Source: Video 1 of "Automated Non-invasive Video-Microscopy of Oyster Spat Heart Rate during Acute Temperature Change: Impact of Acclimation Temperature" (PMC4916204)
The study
The authors build a trans-illuminated, temperature-controlled seawater chamber to film live triploid Pacific oyster spat (Crassostrea gigas, 3.5–4 months old, 1.1–1.7 mm long), acclimated to 10 or 22°C, and follow the heart during 2°C temperature steps between 22 and 10°C.

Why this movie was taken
It illustrates the imaging and edge-detection method. The intact spat lies on a watch-glass, right valve towards the camera, lit from below by fibre optics and viewed from above through a microscope with a colour video camera. No stain or fluorescent marker is used. In the detector overlay, the tip of the left white line is the active point, placed over the heart; the tip of the right white line is a reference point outside the oyster. The detector compares pixel colour at the two points. The file opens on a dark slide with graphic elements and ends on a funders' slide. The acclimation group, temperature, scale and exact layout of the clip are not stated; the text calls the imaging real-time.

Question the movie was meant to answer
Can heart activity be seen and tracked through the intact shell, and how does the detector overlay behave over time?

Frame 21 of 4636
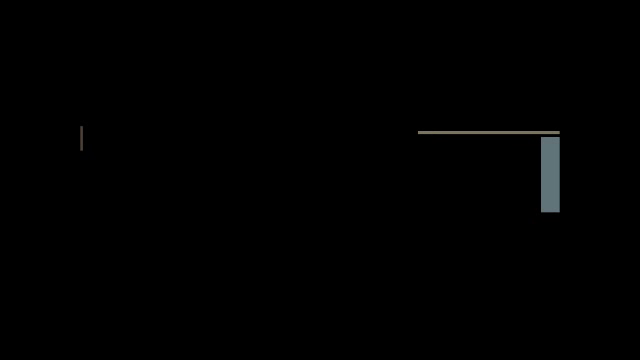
The living system is a Pacific oyster spat a little over a millimetre long, whose shell is still thin enough to let light through. In oysters generally, the heart lies in a pericardial cavity beside the adductor muscle. Two thin-walled auricles collect haemolymph, much of it from the gills, and a muscular ventricle pumps it through arteries into open tissue sinuses. The beat is myogenic: cardiac muscle cells generate their own rhythm, which nerves and transmitters adjust. Because the oyster is an ectotherm, cooling slows the ion channels, calcium cycling and myosin behind each beat, so rate normally falls with temperature; acclimation may shift that relationship, which is what the wider study asks.

This clip tests the prior step, whether the beat can be read through the closed, unstained shell. Each contraction should change the thickness and position of the heart wall, and so the transmitted light at the active point, while the reference point outside the animal should not follow the heartbeat.

The oyster's state is unknown for now: the frame holds only the opening slide's graphic elements, with no shell, heart or detector overlay. It therefore says nothing about whether the heart is beating, its rate or its temperature.

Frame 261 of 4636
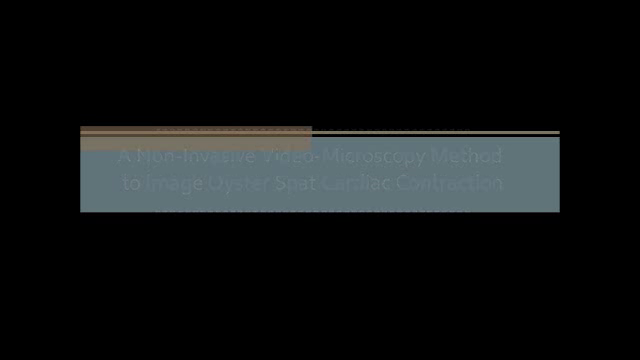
The oyster has still not come into view, so nothing can yet be said about its heartbeat. Over this interval only the title appears, "A Non-Invasive Video-Microscopy Method to Image Oyster Spat Cardiac Contraction", and it is now fading out.

The title does name the target, mechanical contraction of the heart, and "non-invasive" matters physiologically. In other bivalve work, handling, air exposure and shell closure can slow or disturb the beat, partly through nervous control of the heart and falling oxygen once the valves shut. Drilling or prising open a spat this small would probably add such stress, and it could be mistaken for an effect of temperature. Leaving the shell intact should keep the rhythm closer to its undisturbed state, although confinement and bright light could still affect it.

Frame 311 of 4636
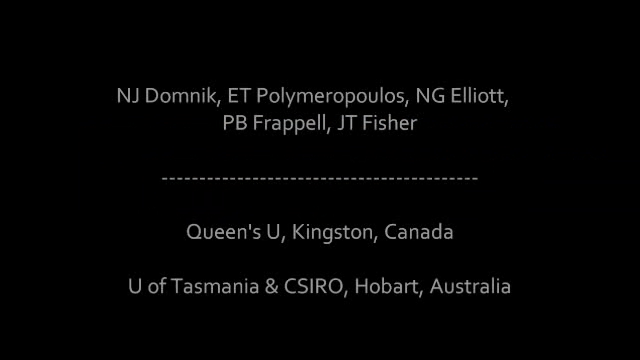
The oyster and its heart are still out of sight: the title clears and the authors and their institutions in Kingston and Hobart take its place, so there is still no evidence about beat, rate or temperature response.

The Tasmanian link does suggest why this heart matters. Pacific oysters are farmed there, often between the tides, and from other work such oysters can meet quick temperature swings as water gives way to air and back. Their heart must keep haemolymph moving while cooling slows it and also lowers the tissues' demand for oxygen. The study's 2°C steps probably probe that kind of short-term adjustment, though in immersed spat, without the added effect of air exposure.

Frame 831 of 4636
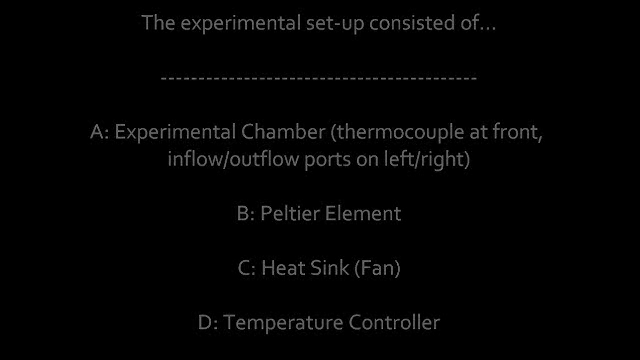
The oyster remains unseen, so its heartbeat and its response to temperature are still unknown. The slide now fading lists what will set the animal's temperature: a chamber with a thermocouple and inflow and outflow ports, a Peltier element with a fan-cooled heat sink, and a controller.

That matters because a spat this small makes almost no heat that it can retain. Its heart should come close to the temperature of the surrounding water quickly, probably within seconds to a minute or so, even through the shell. A thermocouple in the chamber can therefore stand in for heart temperature once each step has settled, although the slide does not show how evenly the water is mixed. The ports would allow seawater to be renewed, which would probably limit oxygen depletion and waste build-up; low oxygen can itself alter heart rate in bivalves and so be confused with an effect of cooling.

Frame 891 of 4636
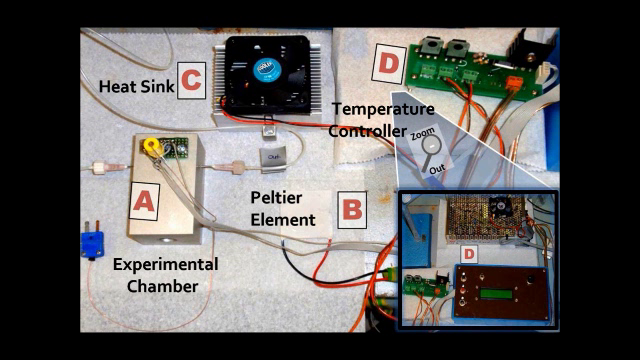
The oyster's heart is still out of view, so its beat remains unobserved. The photograph now shows the parts that will control its temperature. They appear to be laid out separately, so this is not a recording in progress.

The animal will sit in the small block-like chamber, with fine tubing on either side and a thermocouple lead at the front. The Peltier element can pump heat out of that chamber into the finned, fan-cooled sink, and the controller probably holds each step steady. For the heart, steady steps matter because the direct effect of cooling on pacemaker and contractile proteins begins as soon as the tissue cools. Acclimation, in other ectotherms, takes days to weeks as membranes and proteins are remodelled. Short steps should therefore test the heart's existing machinery, leaving differences between the 10 and 22°C groups to reflect their earlier thermal history.

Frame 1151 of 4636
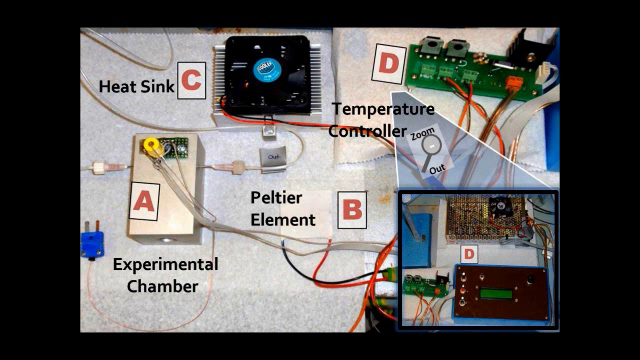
The oyster and its heart are still out of view, and nothing biological happens over this interval: the same still photograph of the apparatus is held throughout. The clip therefore still offers no evidence of a heartbeat, its rate or its response to cooling. The controller's display shows no legible reading either, so no temperature can be assigned to the animal that will follow.

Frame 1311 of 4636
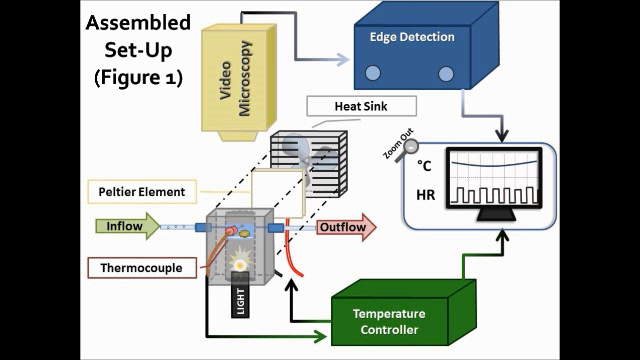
The living oyster and its heart are still unseen: a schematic has replaced the photograph and then holds unchanged. It does show how a heartbeat is meant to become a number. The spat is drawn in flowing seawater, lit from below, with the camera above and the thermocouple tip beside it. That placement supports the earlier point that water temperature can stand in for heart temperature.

Edge detection feeds a heart-rate trace drawn as square pulses, recorded alongside temperature. If real output is similarly on-off, it would capture when the heart wall crosses a threshold, giving beat rate and rhythm but not contraction strength or stroke volume. Cooling can alter filling and force as well as pacemaker rate, so haemolymph output could not be inferred from rate alone.

The drawn temperature dips gently while the pulses stay roughly even, but this is an illustration, not evidence that the heart ignores cooling.

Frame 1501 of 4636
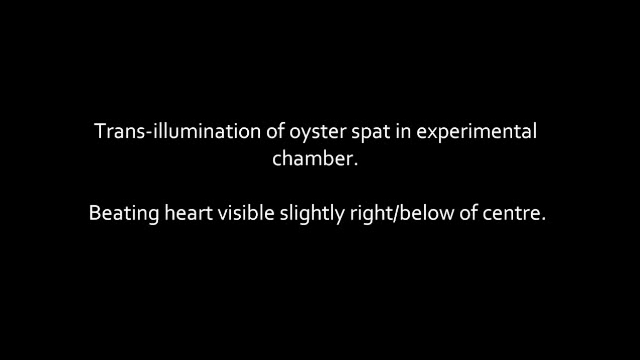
The oyster's heart is still out of view, but the authors now state that it is beating and can be seen through the shell of a spat in the chamber. This caption has replaced the schematic, so the beat is their claim rather than something the movie has yet shown.

When the animal appears, the heart will have to be told apart from other moving tissues. In bivalves generally, gill cilia produce a fast, continuous shimmer, the mantle edge and gills shift irregularly, and the adductor pulls the whole shell shut in occasional twitches. A heartbeat should instead be a local, repeated narrowing and refilling beside the adductor, probably with the auricles and ventricle contracting in turn.

One correction: the schematic's pulses differ slightly in height, so they are not strictly on-off as I implied, though a drawing cannot show whether height tracks contraction strength.

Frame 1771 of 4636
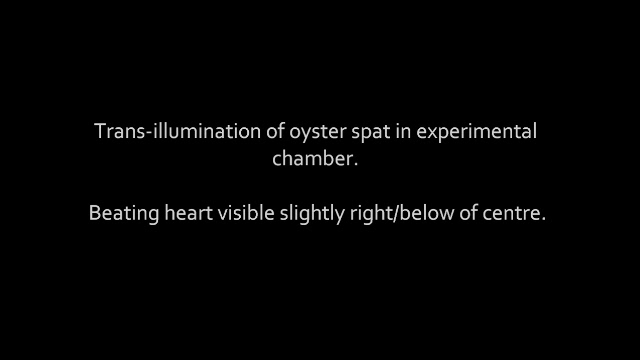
The oyster's heart remains unseen: the same caption is held and is now beginning to fade, so the beat is still the authors' statement, and neither its rate nor its response to temperature can be judged yet.

The caption does say that the first view relies on trans-illumination alone, which sets what the heart can show. Oyster haemolymph carries no haemoglobin and is nearly colourless, so filling and emptying should not appear as a flush of pigment, as it would in a red-blooded animal. The contrast will probably come from the heart wall itself, as its muscle thickens and folds in contraction and thins as the chamber refills, and from neighbouring tissue shifted by each stroke. Dense adductor muscle and the pigmented digestive gland should transmit less light, so the heart may be clearest where the fluid-filled pericardial cavity leaves a paler gap between them.

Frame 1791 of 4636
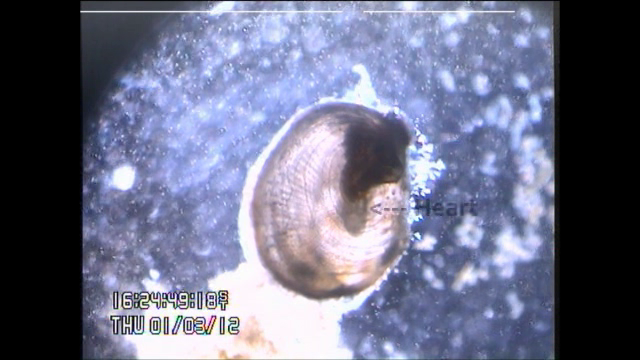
The living spat comes into view at last, with enough light passing through its intact shell to show organs in place, though a single frame cannot show whether its heart is beating. The darkest mass, near the hinge, is probably the digestive gland, dense with pigment and perhaps food. Curved bands crossed by fine striations sweep round toward the far margin and are probably gill filaments, where cilia move water for feeding and gas exchange.

The authors' label places the heart just beyond the dark mass, at a grey-brown tongue of tissue beside a paler area. This position would suit a heart receiving haemolymph from the gills, and partly supports the expected pale gap, although I cannot separate auricles, ventricle and adductor here.

Two white detector lines are already present, but they lie above the oyster and do not reach the heart, so they are not yet sampling its motion. The clock reads 16:24:49, giving a reference for timing any beats that follow.

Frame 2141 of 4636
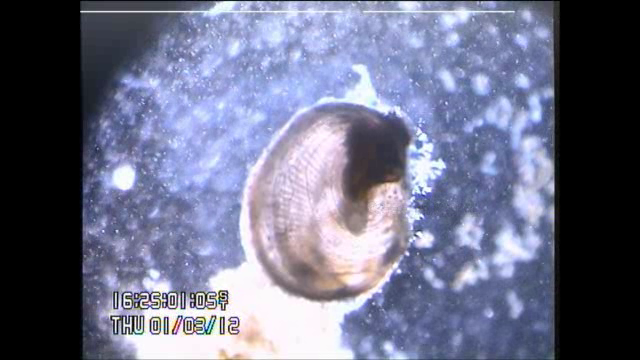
The oyster's heart is beating, and the beat shows through the intact shell. A small pale spot in the upper part of the marked tongue, close to the dark digestive mass, brightens and dims about 1.6 times a second, some 97 beats a minute, while the digestive mass beside it shows no such rhythm. Eighteen brightenings appear in about 11 seconds. Light through the spot probably changes as the chamber wall thickens, thins or moves, although which phase is contraction cannot be told. A rhythm near 2.2 per second could look similar in views a quarter of a second apart, but it fits less well. In larger bivalves the rate is lower, about 20–35 a minute in mussels near 20°C (PMC5155536), and smaller scallops beat faster than larger ones (PMC6438923), so a quick rhythm suits so small an animal.

Over the same time the brown margin opposite the hinge creeps outward, narrowing the pale rim by roughly 20–30 µm if the shell is 1.1–1.7 mm across, while surrounding debris stays put. Mantle extension would suit so gradual a change, although slight closing by the adductor remains possible. The creep is far slower than the beat, so it cannot be its cause.

The heart label has gone, and the detector lines still miss the animal.

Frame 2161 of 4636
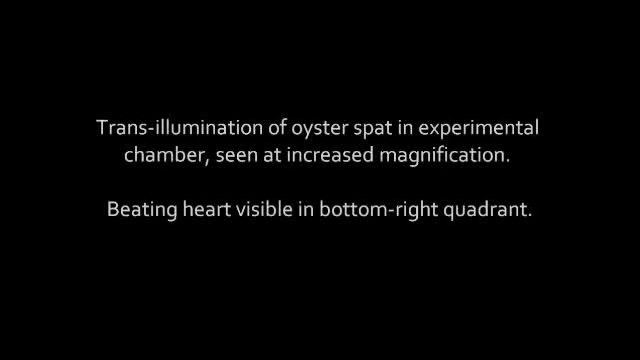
The oyster has left view, but its heart was seen beating in the first living sequence, so the caption's promise of a more magnified spat with its "beating heart visible" now agrees with what the movie has shown. The caption does not say whether this will be the same animal.

Magnification should help because the heart of a millimetre-long spat is probably only a tenth or two of a millimetre across, so each wall stroke may be just tens of micrometres. A closer view might separate the thin auricles from the thicker ventricle and show whether they contract in turn, as in other bivalves. It will equally enlarge shifts caused by the adductor or mantle. The best evidence for the same heartbeat would be a local change repeating at a similar rate in the upper part of the tongue, while the neighbouring digestive gland and shell edge stay still.

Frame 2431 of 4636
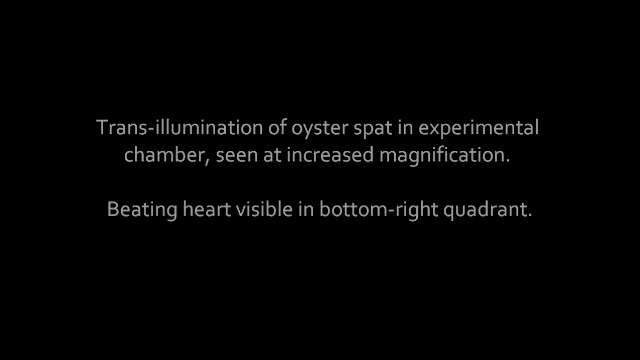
The oyster and its heart stay out of view: the same caption is held and is now fading, so this interval adds nothing about contraction, rate or temperature response. The beat seen in the first sequence remains the only evidence so far.

The break also means the coming view cannot be treated as a continuation of the first. The heart's state may differ, because a bivalve's rate can change with disturbance and water temperature, and neither the animal's identity nor the time between recordings is given. Any beat will have to be timed within the new sequence alone. If the animal and conditions are the same, a rhythm near the earlier 1.6 beats per second would be expected; a clearly different rate would point to another spat, another temperature or a disturbed heart.

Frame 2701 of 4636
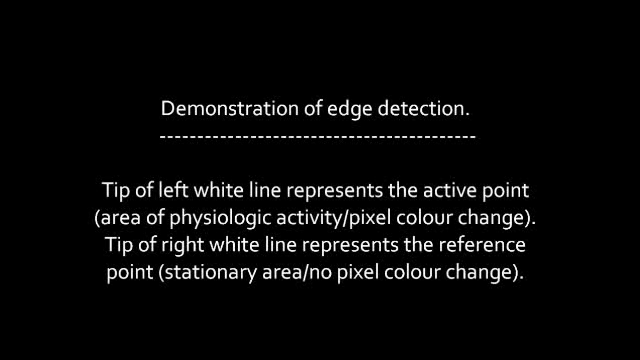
The oyster's heart beats in the closer view while its body holds still. A pale spot in the upper part of the grey-brown tongue, between the dark digestive mass and paler speckled tissue, brightens and dims by roughly a fifth about 1.6 times a second, some 94 beats a minute. The change is confined to this spot, and the lower part of the tongue keeps its shading. The gill bars, digestive mass and shell edge keep their relative positions over about seven seconds, so neither the adductor nor the mantle is producing the rhythm.

The clock starts near 16:25:29, roughly half a minute after the first view. The similar anatomy, the same place of beating and nearly the same rate suggest the same spat in much the same state.

The oyster is now replaced by a caption defining the active and reference points. A stationary reference could offset lamp changes but not adductor movement, which would shift only the active point's tissue. One contraction could also cross the point twice, during emptying and refilling.

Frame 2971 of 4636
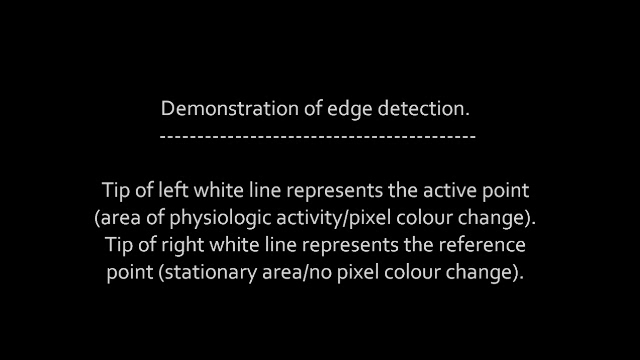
The oyster and its heart remain out of view while the same caption is held and begins to fade, so this interval adds no evidence of contraction, rate or temperature response.

The caption calls the active point an area of "physiologic activity", which is broader than heartbeat: any tissue moving there would change the transmitted light. Where the tip falls on the heart should therefore matter. At the edge of the ventricle, a stroke would probably swap wall for paler surroundings and give a strong change, whereas the middle of the chamber might vary less. In bivalves generally the auricles contract as the ventricle relaxes, so a tip near their junction could register both and confuse the count. In the coming view, a change repeating at the active point, with the digestive gland and shell edge still, would favour the heart over adductor or mantle movement.

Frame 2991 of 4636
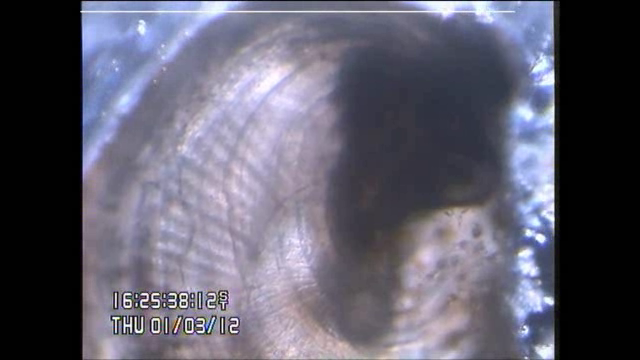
The spat's heart region is back in view, but a single living frame cannot show a contraction. The grey-brown tongue still hangs below the dark digestive mass. The beat seen in the earlier close view lay in the tongue's upper part, near the digestive mass. A slightly paler patch near the rounded end did not pulse there, so it is probably thinner tissue or another organ and not the working chamber.

The clock reads 16:25:38, only seconds after the earlier close view, and the organs are arranged alike, so this is almost certainly the same spat in much the same physiological state. Beside the tongue, finely lined tissue fans out. It could be adductor muscle, which would suit the heart's usual position in oysters, although shell or mantle could also give such lines. If it is muscle, even a slight pull could displace the heart.

The detector overlay runs above the heart, so it is not yet sampling any beat.

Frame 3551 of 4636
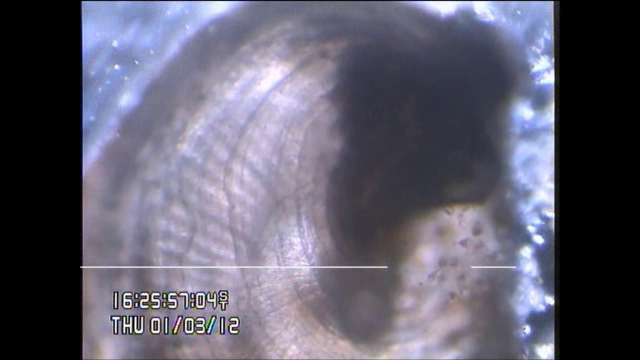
The spat's heart keeps beating steadily at about 1.55 times a second, some 93 beats a minute, at the same spot in the upper part of the tongue. Tissue on either side of the spot darkens slightly as the spot brightens. This opposite change would fit heart wall or haemolymph shifting to and fro, and it argues against lamp flicker, which would brighten everything together.

The rest of the body is quiet. The folds beside the digestive mass keep their arrangement and move only with a slow shared drift of the whole view. The gill bars shift very slightly relative to their neighbours for a few seconds and then settle, at the limit of what can be resolved. Neither change has the rhythm of the beat.

Small particles outside the margin change position from view to view, so the water is moving, driven by gill cilia, the chamber flow or both.

The operator lowers the detector, separates its two tips and brings the active tip to the beating spot's edge, near the border with paler tissue. The tip stays fixed there, so the detector is not yet following the heart. The other tip still overlies the animal, so that reference may not be independent of body movement.

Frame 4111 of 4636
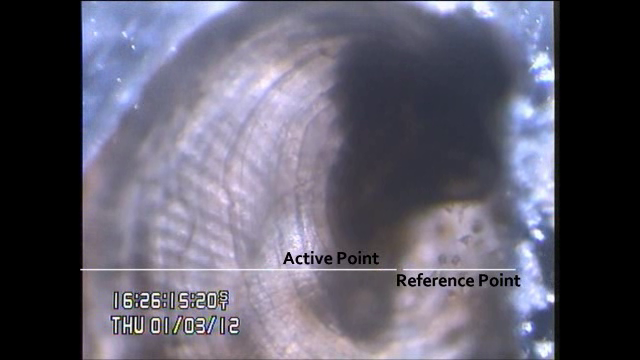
The heart now drives the detector. From about 16:26:09 the active tip jumps back into the heart tongue and returns to its border again and again, while the reference tip stays fixed. The retreats fall into one block of the beat cycle, lasting about three tenths of it or 0.2 second, and recur about 1.56 times a second, matching the pale spot's own rhythm, some 94 beats a minute. The tip retreats when the spot is bright and advances when it is dim, so this on-off movement follows the heart's changing light. Whether the bright phase is contraction or refilling cannot be told.

Before that the operator tunes the placement: both tips are drawn back slightly together, the reference tip is brought to just across the tongue's border, and the active tip is advanced until it nearly touches it. During this setting-up the active tip does not follow the beat.

The shell margin, digestive mass and folds hold their arrangement, so adductor or mantle movement is an unlikely source of the rhythm. With both tips over the animal, small shared body shifts may partly cancel while heart movement alters the contrast between them.

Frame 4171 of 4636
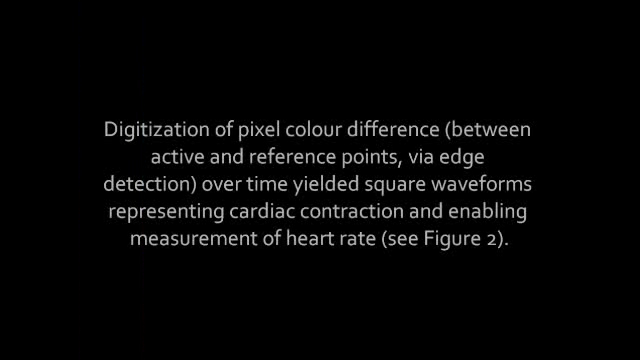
The heart goes on driving the detector to the end of the living sequence. While the shell margin, digestive mass and gill bars stay still, the active tip holds the heart's border, draws back into the tongue in one view and has returned a quarter of a second later, with the reference tip fixed. This retreat falls in step with the earlier ones at about 1.56 per second, so it is one more beat and not an isolated excursion. The longer stretches with the tip at the border do not show missed beats, because views a quarter of a second apart can skip a retreat lasting only about 0.2 second.

The oyster then gives way to a caption saying the digitised colour difference yields square waveforms representing contraction. The tip's two-position movement is that square signal in visible form. It supports the earlier reading that the output times beats without measuring force or stroke volume. No plotted trace or temperature is shown here.

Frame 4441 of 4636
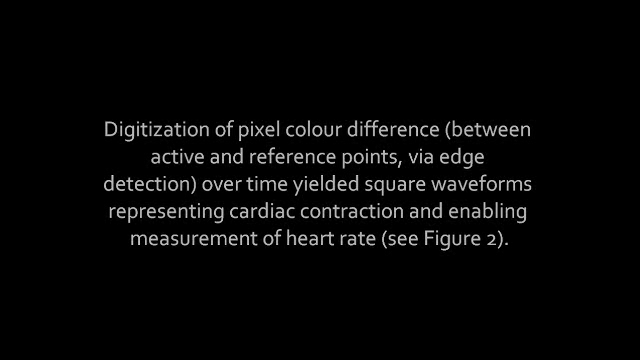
The oyster and its heart stay out of view: the caption on square waveforms is held at full strength and is now fading, so this interval adds no evidence of contraction, rate or temperature response. The caption sends the viewer to the paper's Figure 2 for the plotted waveforms, but the active tip's repeated retreat and return has already shown the same kind of on-off signal.

If each square wave follows one ventricular stroke, the time between successive rising edges would give the beat interval, and so the pace set by the myogenic heart muscle. A missing wave would be harder to read. Bivalve hearts can slow or pause, but a weak stroke or slight body shift could also fail to cross the threshold. Wave width need not equal the length of contraction either, since it depends on where the moving wall crosses the active point.

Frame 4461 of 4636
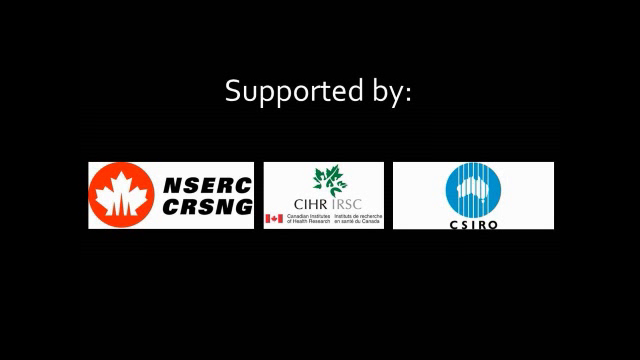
The oyster and its heart do not return: the waveform caption fades out and the funders' slide replaces it, so nothing further is learned about contraction, rate or temperature response.

Taken together, the living sequences show a spat's heart beating through its intact shell at about 93–97 beats a minute, in one small spot beside the digestive mass, while the body stays nearly still. Once its tips were placed and tuned, the detector followed that rhythm with about a dozen cycles of retreat and return in its last eight seconds, although some were skipped between the views examined. This is good evidence that the method reads the heart and not the adductor or mantle. No temperature step appears, so how cooling slows this myogenic heart, and whether acclimation alters that, must come from the paper's measured traces.

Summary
An oyster's heart is a myogenic pump: its muscle sets its own rhythm, driving haemolymph into open tissue sinuses. Here each stroke is read as a change in light passing through an intact, unstained spat.

Titles, apparatus and schematic fill the clip until the animal appears at frame 1791 (clock 16:24:49). Until about 16:25:01 a small pale spot in the upper part of the marked tongue, beside the dark, probable digestive mass, pulses about 1.6 times a second. The margin opposite the hinge creeps outward far more slowly, probably through mantle or adductor. A closer view from 16:25:29, almost certainly of the same spat, shows the same spot beating in a quiet body.

From 16:25:38 (frame 2991) the beat continues at about 1.55 per second while the operator brings the detector to the heart's border. From about 16:26:09 (frame 3913) until the living sequence ends near 16:26:17, the active tip retreats and returns in step with the beat. No temperature step or plotted trace is shown; captions and credits follow.

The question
Yes, for seeing and tracking the beat. The pale spot brightens and dims rhythmically in all three living sequences, at 93–97 beats a minute, while the digestive mass beside it shows no such rhythm. The images examined were a quarter of a second apart, so a rate near 2.2 per second could look similar; the uneven clock intervals between images favour the slower rate.

The detector starts above the heart, reaches its border by frame 3551, and stays fixed until its tips are brought close together. It then follows the heart: the active tip switches between two positions about 1.56 times a second, retreating for about 0.2 second whenever the spot is bright, with the reference tip fixed. About twelve cycles pass before the sequence ends. The signal times beats; it does not measure force or stroke volume, and temperature response is not tested.

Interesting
1. Tissue on either side of the beating spot darkens slightly as the spot brightens (frames 3089–3433). Wall or haemolymph may be shifting between neighbouring parts of the heart, perhaps auricle and ventricle. Confidence is low to moderate. High-speed brightness traces matched to sections would show which part contracts first.

2. Finely lined tissue fans out beside the heart (frame 2991). If it is adductor, its pulls could displace the heart and be counted as beats. Confidence in its identity is low. Polarised light or phalloidin staining of fixed spat could identify muscle; tracking it alongside heart and shell would reveal any mechanical coupling.

3. The rate is slightly lower in the later views (about 97, then 93–94 a minute) within a minute and a half. The heart may be settling after disturbance, or the water may have cooled slightly. Confidence is low, because the first view is short and temperature is not shown. Longer recordings at a logged, constant temperature would separate these.

